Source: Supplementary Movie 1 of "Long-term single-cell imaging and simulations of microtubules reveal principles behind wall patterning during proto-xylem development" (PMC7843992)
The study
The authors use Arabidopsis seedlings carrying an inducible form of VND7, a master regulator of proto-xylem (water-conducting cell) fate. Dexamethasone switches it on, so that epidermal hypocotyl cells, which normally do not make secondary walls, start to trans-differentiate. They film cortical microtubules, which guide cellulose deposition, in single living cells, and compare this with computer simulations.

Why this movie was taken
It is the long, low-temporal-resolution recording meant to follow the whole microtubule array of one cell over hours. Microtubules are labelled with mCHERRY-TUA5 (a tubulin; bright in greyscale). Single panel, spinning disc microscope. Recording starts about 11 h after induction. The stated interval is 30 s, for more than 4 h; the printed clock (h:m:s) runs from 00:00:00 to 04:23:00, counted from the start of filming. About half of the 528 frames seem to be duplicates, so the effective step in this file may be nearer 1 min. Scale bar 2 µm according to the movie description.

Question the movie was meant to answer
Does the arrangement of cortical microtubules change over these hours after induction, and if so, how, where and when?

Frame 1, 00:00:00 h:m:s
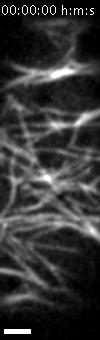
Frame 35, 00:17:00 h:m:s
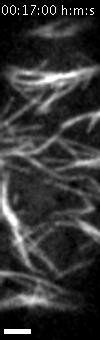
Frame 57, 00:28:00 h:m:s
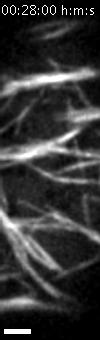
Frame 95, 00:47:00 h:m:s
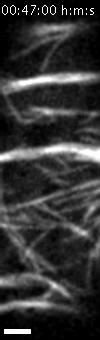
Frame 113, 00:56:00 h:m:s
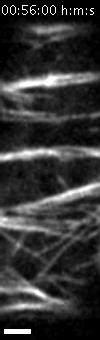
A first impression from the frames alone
Several band sites seem marked from the first frame: the last band to form reoccupies the site of an early bundle that broke up. Seen: at 00:00–00:15 a transverse bundle lies where the wedge-derived band finally settles after 03:30, although the array there broke up, became oblique and then formed a wedge in between. The lowest and uppermost sites are also occupied at 00:00. Short transverse strands already lie at the site where the second band grew by 01:45. Of the final bands, only the mid-cell one lacks a clear transverse forerunner at 00:00. The notes treat band positions as emerging after 00:28 and the wedge region as simply late. Inference: a cue outlasting individual microtubules (membrane domain, wall trace or surviving nucleators) may mark sites before bands are stable. Chance overlap is possible with few bundles in one strip.

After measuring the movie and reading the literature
Early bundles do not reliably mark final bands
In a plant cell building striped wall patterns, one early bundle of microtubules lies exactly where the last stripe ends up, but early bundles did not predict the final stripes beyond chance in four of five cells filmed, and this stripe formed from two arms that merged rather than by refilling an empty site.

As these epidermal cells turn into water-conducting cells, a loose mesh of cortical microtubules sorts into spaced bands. The first reader proposed that several band sites are marked from the start.

Tests first. In this cell early bundles do not predict final sites: 2 of 4 bands are hit against 38% expected, mean distance is 13.2 px against 11.2 at random, and signal equals background (p 0.48-0.73). The test is weak: with four bands it passes only at 180-210 min. Among four other cells, only cell 3 matches at the first time point, borderline. Pooling all five gives p 0.051, or 0.035 allowing small shifts; without cell 3, 0.14 and 0.22. So a modest bias is not excluded. The decisive test, continuous filming from before induction with a ROP or MIDD1 marker, cannot be run here.

The coincidence that prompted the claim is real. At 00:00 a transverse bundle is centred at y = 220 px, and the final wedge-derived band is at 220. The mid-cell band indeed lacks a forerunner. Other matches are looser: the uppermost bundle starts 18 px (1.3 µm) from its final place, and the lowest band follows two early bundles, at 272 and about 300, that end as one near 291. The shifts oppose each other, so this is not stage drift.

The wedge site was thinned, not emptied. Transverse coverage fell to about 0.3-0.5 around 20-25 min, yet strands remained in sampled frames; from about 50 min two arms filled the zone, then straightened and converged after 03:00. A band made this way lies between its arms without needing memory. Microtubule-level descent was not tracked, so continuity is inferred.

Cell 3 may simply be further along: the paper's gap/band dynamics ratio is about 1.6 at its first time point, while cells 1, 2 and 4 start near 1. Its band contrast, however, is not higher. Pooled resemblance to the final pattern becomes clear by about 1 h even without cell 3 (p 0.008), during rearrangement.

The paper plots this very cell as a kymograph (Fig. 1a,b), marks both mergers, and discusses a prepattern while saying none has been shown in proto-xylem. Later models impose a ROP prepattern and study alignment, not inherited positions.

Conclusion: one site coincides, but the marking claim is not supported. The solid part, shifting and merging of bands, is already published.

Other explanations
1. A latent cue (ROP/MIDD1 domain, wall trace, nucleators) marks sites before banding: about 18%. For: cell 3, pooled p 0.035-0.051 and the 1 px wedge match. Against: no enrichment in the main cell (p 0.29-0.73); no robust match in cells 1, 2, 4; bands shift over 1 µm and one is absorbed. Supplementary Fig. 1d shows no stained secondary wall at early or mid stage, which argues against a secondary-wall trace. Direct test (marker, pre-induction filming) cannot be run here.

2. Cell 3 is simply further along (about 65% as the reason for its match). For: its gap/band G ratio is already about 1.6 at 0 h and 6 at 0.5 h, while cells 1, 2 and 4 start near 1; its bands are in place by 30 min. Against: its initial band contrast, 0.34, is close to the others' 0.27-0.35.

3. Cell geometry positions the end-most bands (about 20% as a contributor). Not tested; both move.

4. Artefact from drift, duplicate frames or display scaling (about 3%). Opposed shifts and distinct frames argue against it.

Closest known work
PMC7843992 (source, opened): nearest. Same cell, kymograph, shifting and merging; prepattern proposed but not shown. Left as new: only a quantitative test of early against final positions, which is largely negative and underpowered.
PMC11811878 (opened at passages): simulations impose a static ROP prepattern and show that co-alignment of the initial array speeds banding. Concerns orientation, not inherited axial positions.
PMC10901209 (opened at passages): review of ROP patterning; protoxylem bands follow initial array orientation. Again orientation, not axial site.
PMC9065968 (title and opening only): secondary wall patterning review.
Higa et al. 2024 (MIDD1 and wall spacing): seen only as a citation; not opened.

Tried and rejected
Duplicate or spliced frames: rejected. Rigid drift: rejected, opposed shifts. Cell 1 first-block match (p 0.00-0.03 after registration): rejected, since registration needed 52 px or hit the 20 px limit, and unregistered r was -0.07 with p 0.99, while peak hits were below chance. Envelope registration is unreliable for cells 1 and 2, which drift or rotate between blocks, so their negatives are weak; cell 2 unregistered gives p 0.06-0.09 at time 0. Pooled five-cell test run in a check: borderline, driven mainly by cell 3; its pooled runs used no registration. Many test variants were run with no multiple-testing correction. Main-cell test is underpowered (not significant at 60-150 min although bands are visible).

